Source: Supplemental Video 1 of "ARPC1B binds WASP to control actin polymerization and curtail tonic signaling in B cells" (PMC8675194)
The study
The authors use cells from patients with inherited deficiency of ARPC1B, one subunit of the actin-branching ARP2/3 complex, to ask what this subunit does in the actin cytoskeleton and resting signalling of human immune cells, especially B cells.

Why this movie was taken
It is a representative recording for single-particle tracking of B cell receptors (BCRs). The cells are EBV-transformed lymphoblastoid B cell lines (LCLs), unstimulated. Left panel: control LCL, from an unrelated donor. Right panel: LCL from ARPC1B-deficient Patient 1. Surface IgG-BCRs are sparsely labelled with Cy3 anti-IgG Fab fragments, so the bright spots report labelled receptors, shown in greyscale. Cells were attached to coverslips coated with anti-MHC-II antibody and imaged live by epifluorescence (100x objective, EM-CCD camera). The methods give continuous acquisition at 10 frames per second for 10-20 s; the file has 83 frames and is described as real-time, but no clock or scale bar is visible, so its exact duration and scale are unsure.

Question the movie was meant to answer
How do individual IgG-BCRs behave in the plasma membrane of resting control and patient cells, and does their motion differ between the two?

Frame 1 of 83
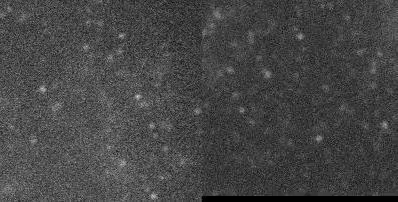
IgG-BCRs on these resting B cells sit in a plasma membrane backed by a cortical actin meshwork, and each spot is probably one labelled receptor or a few close together. The Fab is monovalent, so it should tag receptors without crosslinking them, and the anti-MHC-II coat holds the cell down without binding the BCR, although MHC-II engagement may not be entirely neutral. In other resting B cells, cortical actin and its membrane linkers slow and confine BCRs, and disrupting actin with latrunculin frees receptors and can trigger signalling without antigen [PMC4327415]. ARP2/3 builds the branched part of that network, but its effect is not predictable in advance: in antigen-activated B cells, inhibiting ARP2/3 made BCRs slower, not faster [PMC6978525]. The experiment asks which way losing ARPC1B moves a resting receptor. The related subunit ARPC1A, reported to rise in ARPC1B-deficient EBV-transformed B cells [PMC6877333], might partly compensate.

At the start, both the control and the patient cell carry scattered, separate receptors, with no large cap or central cluster such as antigen-engaged cells form. That fits an unstimulated state, though sparse labelling would hide small clusters among unlabelled receptors. Some receptors are compact and bright while others are faint and smeared, either because they moved during the exposure or because they lie out of focus. One frame cannot reveal mobility, and spot number or brightness cannot be compared as receptor abundance, since labelling and background differ between the cells.

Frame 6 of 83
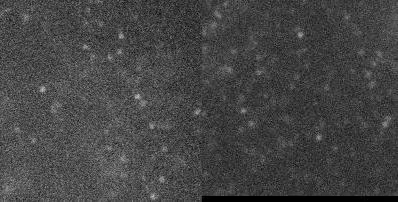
In both cells, IgG-BCRs already fall into two behaviours over these few frames, about half a second if the stated rate holds: some stay put while others wander. Many bright control receptors hold almost the same position, as expected if cortical actin or its membrane linkers confine them, although attachment to the coverslip or to other proteins could look the same. A few fainter control receptors shift or cannot be followed securely.

The patient cell also keeps several receptors nearly in place, with small jitter, so losing ARPC1B has not freed every BCR. One initially bright patient receptor stays near its start, then drifts sideways and dims. Its path fits diffusion through the membrane; the dimming could mean bleaching of one of several dyes, separation of overlapping receptors or loss of focus. Receptors near the opposite side of the patient field also rearrange, but their identities are ambiguous. This interval is too short to rank mobility between the cells.

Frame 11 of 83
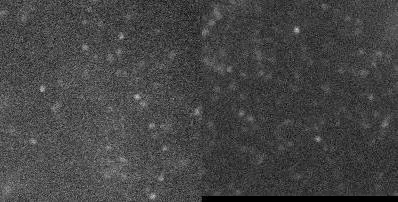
Two IgG-BCR signals come together in the patient cell and stay together. A bright, wandering receptor lies beside a faint one that has kept its place since the first frame. Within about two frames the bright one closes the gap, so the joint signal looks stretched, and from then on a single compact spot sits at the faint receptor's site, nearly as bright as the two combined. The sudden stop at an occupied site suggests that both were held in one cortical confinement zone or on one tether, although a random step followed by chance overlap cannot be excluded and binding is not shown. Two other neighbouring patient receptors fluctuate and end somewhat closer together, still clearly apart. Several fainter patient receptors shift, blur or fade, so their paths are uncertain.

Most bright control receptors remain almost where they were, including a close pair that keeps its spacing, which strengthens the evidence for lasting restraint of this subset. A few faint control receptors become diffuse. The contrast hints at freer motion in the patient cell, but other patient receptors also stay nearly fixed, and bright, slow receptors are easiest to follow.

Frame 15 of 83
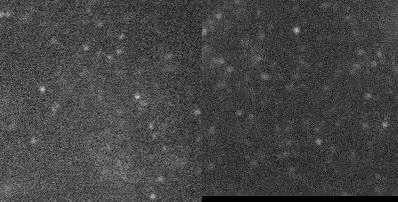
IgG-BCRs switch between movement and restraint in the patient cell, and even a strongly held one can hop. One of the three brightest patient receptors moves nearly its own width over two frames, then holds its new position. The other two stay put, so this is not the cell or stage sliding; a hop to an adjacent cortical zone, or slack in a tether, would fit. One faint, smeared patient receptor shifts slightly, then becomes compact and holds its place for the last three frames. It may have been caught in the same way, although coming into focus could contribute to its sharpening. The neighbouring patient pair comes closest midway and then separates again, which favours independent motion over stable binding. Fainter patient receptors elsewhere still rearrange too quickly to link securely.

The control cell also appears to contain mobile receptors. Near its margin, one sharpens, then a streak appears farther outward, followed by two adjacent spots. A fast receptor passing another would explain this, but identity is uncertain. Most bright control receptors remain nearly fixed. This tempers the earlier hint of a difference: both cells probably hold mixed populations, and the proportions need many tracks.

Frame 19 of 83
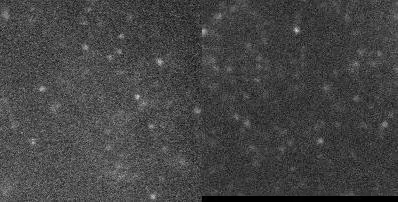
IgG-BCRs in the patient cell now show a release from restraint. One fairly bright patient receptor jitters near its position for the first few frames, then takes a longer step and dims. Another, compact at the start, blurs as it shifts. Both could be slipping out of cortical confinement or off a tether, though random diffusion and focus change remain possible. Two neighbouring patient receptors drift the same way by similar amounts while the brightest one stays fixed, so the whole cell is not sliding. Shared local membrane or cortex movement could carry this pair, but so could chance.

The control cell probably shows the reverse transition: faint, smeared signal becomes an elongated streak, then a compact bright receptor in the last frame. A fast receptor slowing down would concentrate its light this way, although arrival into focus is an alternative and one frame does not prove arrest. Most bright control receptors hold still. Mobile and restrained receptors therefore appear in both cells, and any difference probably lies in how often and how long they are held.

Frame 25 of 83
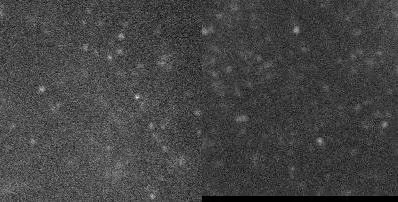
Restraint of IgG-BCRs is also reversible in the control cell. The receptor that had just condensed from a streak stays compact near one position for about six frames, roughly 0.6 s at the stated rate, shifts slightly and dims, then becomes a broad, faint smear in the last frame. Arrest followed by escape from cortical confinement or a tether, with fast movement during the exposure at both ends, would explain the whole sequence. Passage through focus remains an alternative, and the receptor is not recovered elsewhere. Most other bright control receptors remain fixed, so this is not the whole cell moving.

In the patient cell, the neighbouring pair closes up within about two frames, stays side by side, and finally blurs into one elongated spot. The receptors may share a confinement zone despite ARPC1B loss, or stay close by chance; this optical overlap does not show binding. The brightest patient receptor and two others stay almost still, while many fainter ones rearrange too quickly to link. Both cells therefore keep mixed populations, without a secure mobility ranking.

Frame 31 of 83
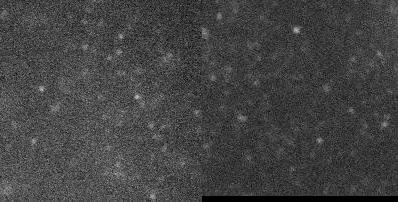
Close neighbouring IgG-BCRs in the patient cell stay together longer than a passing encounter would suggest. The pair resolves into two adjacent receptors again, tilts as one partner shifts around the other, then merges into a nearly single compact spot for about two frames and ends slightly elongated. Staying side by side for this whole interval makes a shared cortical confinement zone or common tether more plausible than before. Still, their separation is near the optical limit, and bleaching of one dye could also make them look merged, so binding is not shown.

Nearby, a fainter patient receptor becomes compact and then holds its place with small jitter for about five frames, so new restraint can still form without ARPC1B. The brightest patient receptors stay put.

In the control cell, a diffuse patch near the margin sharpens for about two frames and then spreads again, probably a brief pause of a mobile receptor, or a focus change. Most bright control receptors remain fixed.

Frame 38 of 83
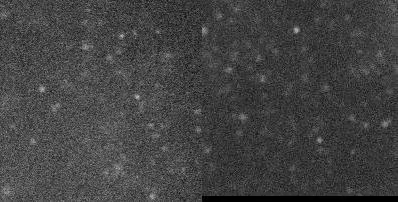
IgG-BCRs in the patient cell alternate between drift and restraint without needing a single jump. One patient receptor shifts progressively inward over roughly four frames, blurs midway, then becomes compact and holds for the last three. Step-by-step diffusion followed by capture in a cortical zone or on a tether would explain this. Two fainter patient receptors also sharpen and then stay nearly in place for about five frames, whereas a neighbour of one drifts and is lost. Confinement in the patient cell is therefore recurrent, possibly through remaining ARP2/3 activity or unbranched actin. The close pair remains one elongated spot whose brightness fluctuates, so co-residence continues but binding is still unproven.

The control cell does the same: a receptor appears near the edge of the field and then holds for five or six frames. One fixed control receptor dims briefly and recovers in place, a caution against reading every fading as escape. Lasting restraint still dominates among bright control receptors.

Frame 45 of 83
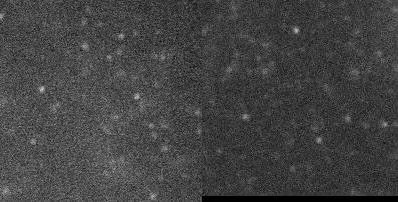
The close IgG-BCR pair in the patient cell draws into a single compact spot. What was one elongated signal shortens with only a small shift and then holds still for about seven frames. The brightness of the area does not drop, so neither receptor need have bleached or left; both probably sit in the same small cortical confinement zone, closer than the optics can separate. A third receptor arriving is less likely, and binding is still not shown. A receptor farther inward jitters in place for the first few frames, stretching as it does so, then drifts steadily away and dims. Gradual diffusion out of a weak or leaky zone would fit better than a sudden hop. Nearby, another that has long kept its place fades and brightens again, briefly broadened, perhaps by a second receptor passing it. The brightest patient receptor remains fixed, so neither stage drift nor whole-cell movement explains these differences.

In the control cell, a small concentrated signal within the brighter hazy region spreads into diffuse haze, through mobile receptors dispersing or loss of focus. Most compact control receptors hold position. The lasting restraint there still looks more widespread, but these few paths cannot establish a difference.

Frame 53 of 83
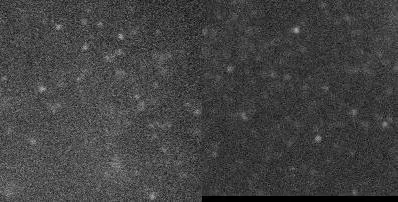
IgG-BCRs in the patient cell again show restraint at different strengths. The bright receptor that had hopped earlier returns to about its first position over roughly four frames, as expected if two adjacent cortical zones, or two stops on a slack tether, were open to it; the two other brightest receptors barely move. The compact pair begins to change outline, elongating first one way, then another, as if its two unresolved receptors were shifting around each other. Another patient receptor, held at one site since the first frame, looks stretched while a second lies beside it and is compact again by midway, so this is a neighbour leaving and not a new arrest.

In the control cell, a mobile signal near the margin condenses into a bright compact receptor for about three frames and then smears again, another brief arrest or passage through focus. A long-fixed bright receptor loses more than half its signal in a single step and leaves a fainter spot in place; a second fixed receptor loses about half two frames later. Such steps without a path away fit bleaching of one of several dyes, so the brightest spots probably carry more than one label. Elsewhere, a new control receptor appears and stays put. Track length is therefore partly limited by dye lifetime.

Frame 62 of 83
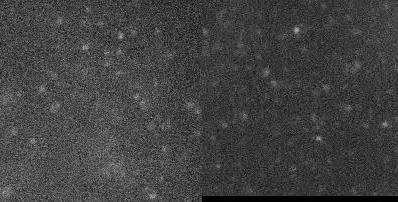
The two IgG-BCRs that had shared one small area of the patient cell's membrane for some three seconds now part company, and only one of them leaves. This is the pair that closed up early in the movie and later merged into one compact spot. It broadens, then resolves into two; one partner stays essentially in place while the other moves steadily away over the remaining frames. The separation shows that the compact spot did hold two receptors and argues against stable binding. Probably one partner is held by a tether or cortical zone while the other diffuses free. Another patient receptor sharpens from a smear and then stays nearly put, whereas a compact one nearby smears and is lost. One patient receptor fixed since the first frame vanishes almost at once with no path away, which fits bleaching. The brightest patient receptors stay fixed.

In the control cell, one bright receptor, fixed for most of the movie, dims early and probably reappears fainter a short distance away, so some bright control receptors are not permanently restrained. Another appears beside a fixed receptor and stays next to it. Several other control receptors hold position, one fading in place, consistent with bleaching.

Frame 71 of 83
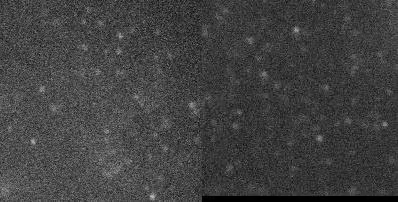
An IgG-BCR that has escaped can wander back. In the patient cell, the partner that left the pair reverses: it first hovers at its farthest point, then creeps back toward the one that stayed, which jitters within a small area, and the gap narrows by about a third. Slow diffusion in a patch of membrane only weakly fenced by the cortex would explain both the departure and the return; neither attraction nor binding is shown, and linking through the faint frames is probable, not certain. A long-fixed patient receptor brightens and stretches for about two frames, then becomes compact in the same place, probably because a mobile receptor passed it without being captured. Elsewhere, a streaked signal is followed by a compact receptor that still shifts, suggesting slowing rather than arrest, though its identity is uncertain. The brightest patient receptors remain fixed.

In the control cell, one receptor drifts slowly, fades and is lost, and another appears and stays nearly put. The close control pair stays together, with one partner edging nearer, so they are restrained but not rigidly anchored.

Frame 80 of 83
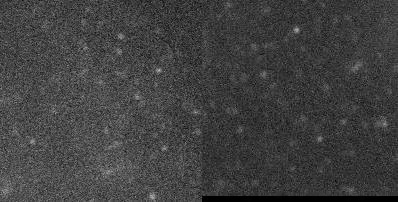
Neighbouring IgG-BCRs continue to move independently in the patient cell. The pair that had crept together separates again: one receptor shifts gradually across and away, while the other stays nearly put before blurring at the end. This reversal supports random diffusion rather than attraction. Another bright patient receptor shifts slightly, dims and is lost within about three frames, probably by release, though bleaching or focus loss remains possible. A fixed patient receptor briefly looks double and then compact again, as if a mobile one passed without being captured. The brightest patient receptors remain fixed, so strong restraint persists throughout without ARPC1B.

In the control cell, a faint receptor sharpens and holds its place from early in the interval to the end, with only slight drift, probably a new confinement. The brighter member of the close control pair fades near its site while its partner stays; bleaching fits better than escape, since no path leads away. Both cells show capture and loss, so ranking their mobility still needs many tracks.

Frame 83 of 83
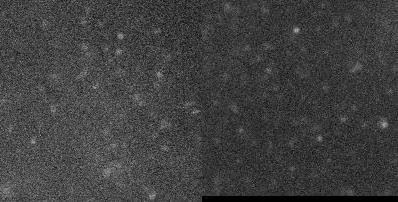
IgG-BCRs in the control cell show that restraint there can also loosen. One bright control receptor moves about its own width over two frames, then holds its new place, while nearby receptors stay put. A hop between cortical zones or slack in a tether would fit, as would ordinary diffusion. Another, compact at first, broadens into two faint parts, probably by release or a second receptor emerging beside it.

In the patient cell, one receptor blurs, creeps sideways and dims, a slow drift. Another stretched signal becomes compact and brighter in nearly the same place, probably because a mobile neighbour overlapped with it or left; this does not show clustering. The brightest patient receptors remain fixed to the end.

The movie therefore ends with restrained and mobile receptors in both cells and no visible cap. What has differed over the movie is their share: control spots were found again at the same place after half a second about one and a half times as often as patient spots. Some patient receptors are still firmly held without ARPC1B, unless the most rigid spots are label stuck to the coverslip. Whether other cells of each genotype differ in the same way needs tracks from many of them.

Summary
IgG-BCRs in a resting B cell diffuse in a plasma membrane whose cortical actin is known from other B cells to fence and slow them. Both cells carried mobile and restrained receptors throughout the movie, about 8 s if the stated rate holds. About a dozen control receptors kept their sites from frame 1 to 83. Some control spots lost signal in place in single steps (about frames 19, 47, 49, 58 and 74), as expected from bleaching of spots carrying two or three dyes.

In the patient cell, about half a dozen receptors also kept their sites for most of the movie, but more receptors wandered. A bright mobile one joined a faint fixed one (frames 7-8) and the joint spot then stayed to the end. Another bright one hopped nearly its own width (12-14) and returned (45-49). One pair closed up (about 20), merged into a compact spot (39-45), split with one partner leaving (54-62), and partly closed again (63-71). Control receptors also showed brief arrest and release (19-25, 46-52) and a late hop (81-83). Switching between diffusion and cortical confinement or tethering would explain this, but focus changes and ordinary diffusion can look similar. No large cap formed, as expected without antigen.

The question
The movie answers the question for these two cells. IgG-BCRs in both range from nearly fixed to rapidly wandering, and single receptors probably switch between these states. Their proportions differ: about 68% of control spots but 44% of patient spots had a spot at the same place five frames later (about 0.5 s), and 61% against 37% after twenty frames. The order held at every brightness cutoff, and every quarter of the control field exceeded every quarter of the patient field. Overall signal fell similarly in both, so bleaching is an unlikely cause. Among receptors that did move, mean squared displacement over five frames was nearly twice as large in the patient cell, though fast, faint receptors are hard to link.

This fits looser restraint without ARPC1B but does not prove that ARPC1B is the cause, with one cell per genotype from unrelated donors and no actin marker. Earlier work predicts either direction: latrunculin freed BCRs in resting B cells [PMC4327415], whereas ARP2/3 inhibition slowed them in antigen-activated cells [PMC6978525]. Diffusion coefficients and confinement sizes from many cells are needed.

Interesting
1. Some patient receptors are held almost rigidly: one from frame 1 to 83, and the joined spot from frame 8. ARPC1A-containing ARP2/3 could contribute, since ARPC1A is reported to rise in ARPC1B-deficient EBV-transformed B cells [PMC6877333]; so could formin-built actin or membrane linkers. The plainest alternative is label stuck to the coverslip, which a similar BCR tracking study removed before analysis [PMC5595841]. The persistence is clear; the cause is a guess. Test with immobilised-label controls, ARPC1A knockdown, formin inhibition, latrunculin and ARPC1B re-expression.

2. Mobile patient receptors stop where another already sits. One joins a resident and stays at least 7 s, with a brightness near the sum of the two (7-83); the pair stays together for about 3 s, then only one leaves (20-62). They may share a corral or a tether. Confidence is high for the co-residence, low for its cause. Test with two-colour Fab tracking and a live actin reporter, comparing dwell times with chance encounters.

3. A control receptor near the margin repeatedly condenses and smears within one small area (19-25, 28-29, 46-52). This could be one receptor trapped again and again by the same cortical or membrane structure, or several passing through focus. Confidence is low. Test with TIRF, a membrane dye and longer-lived labels.

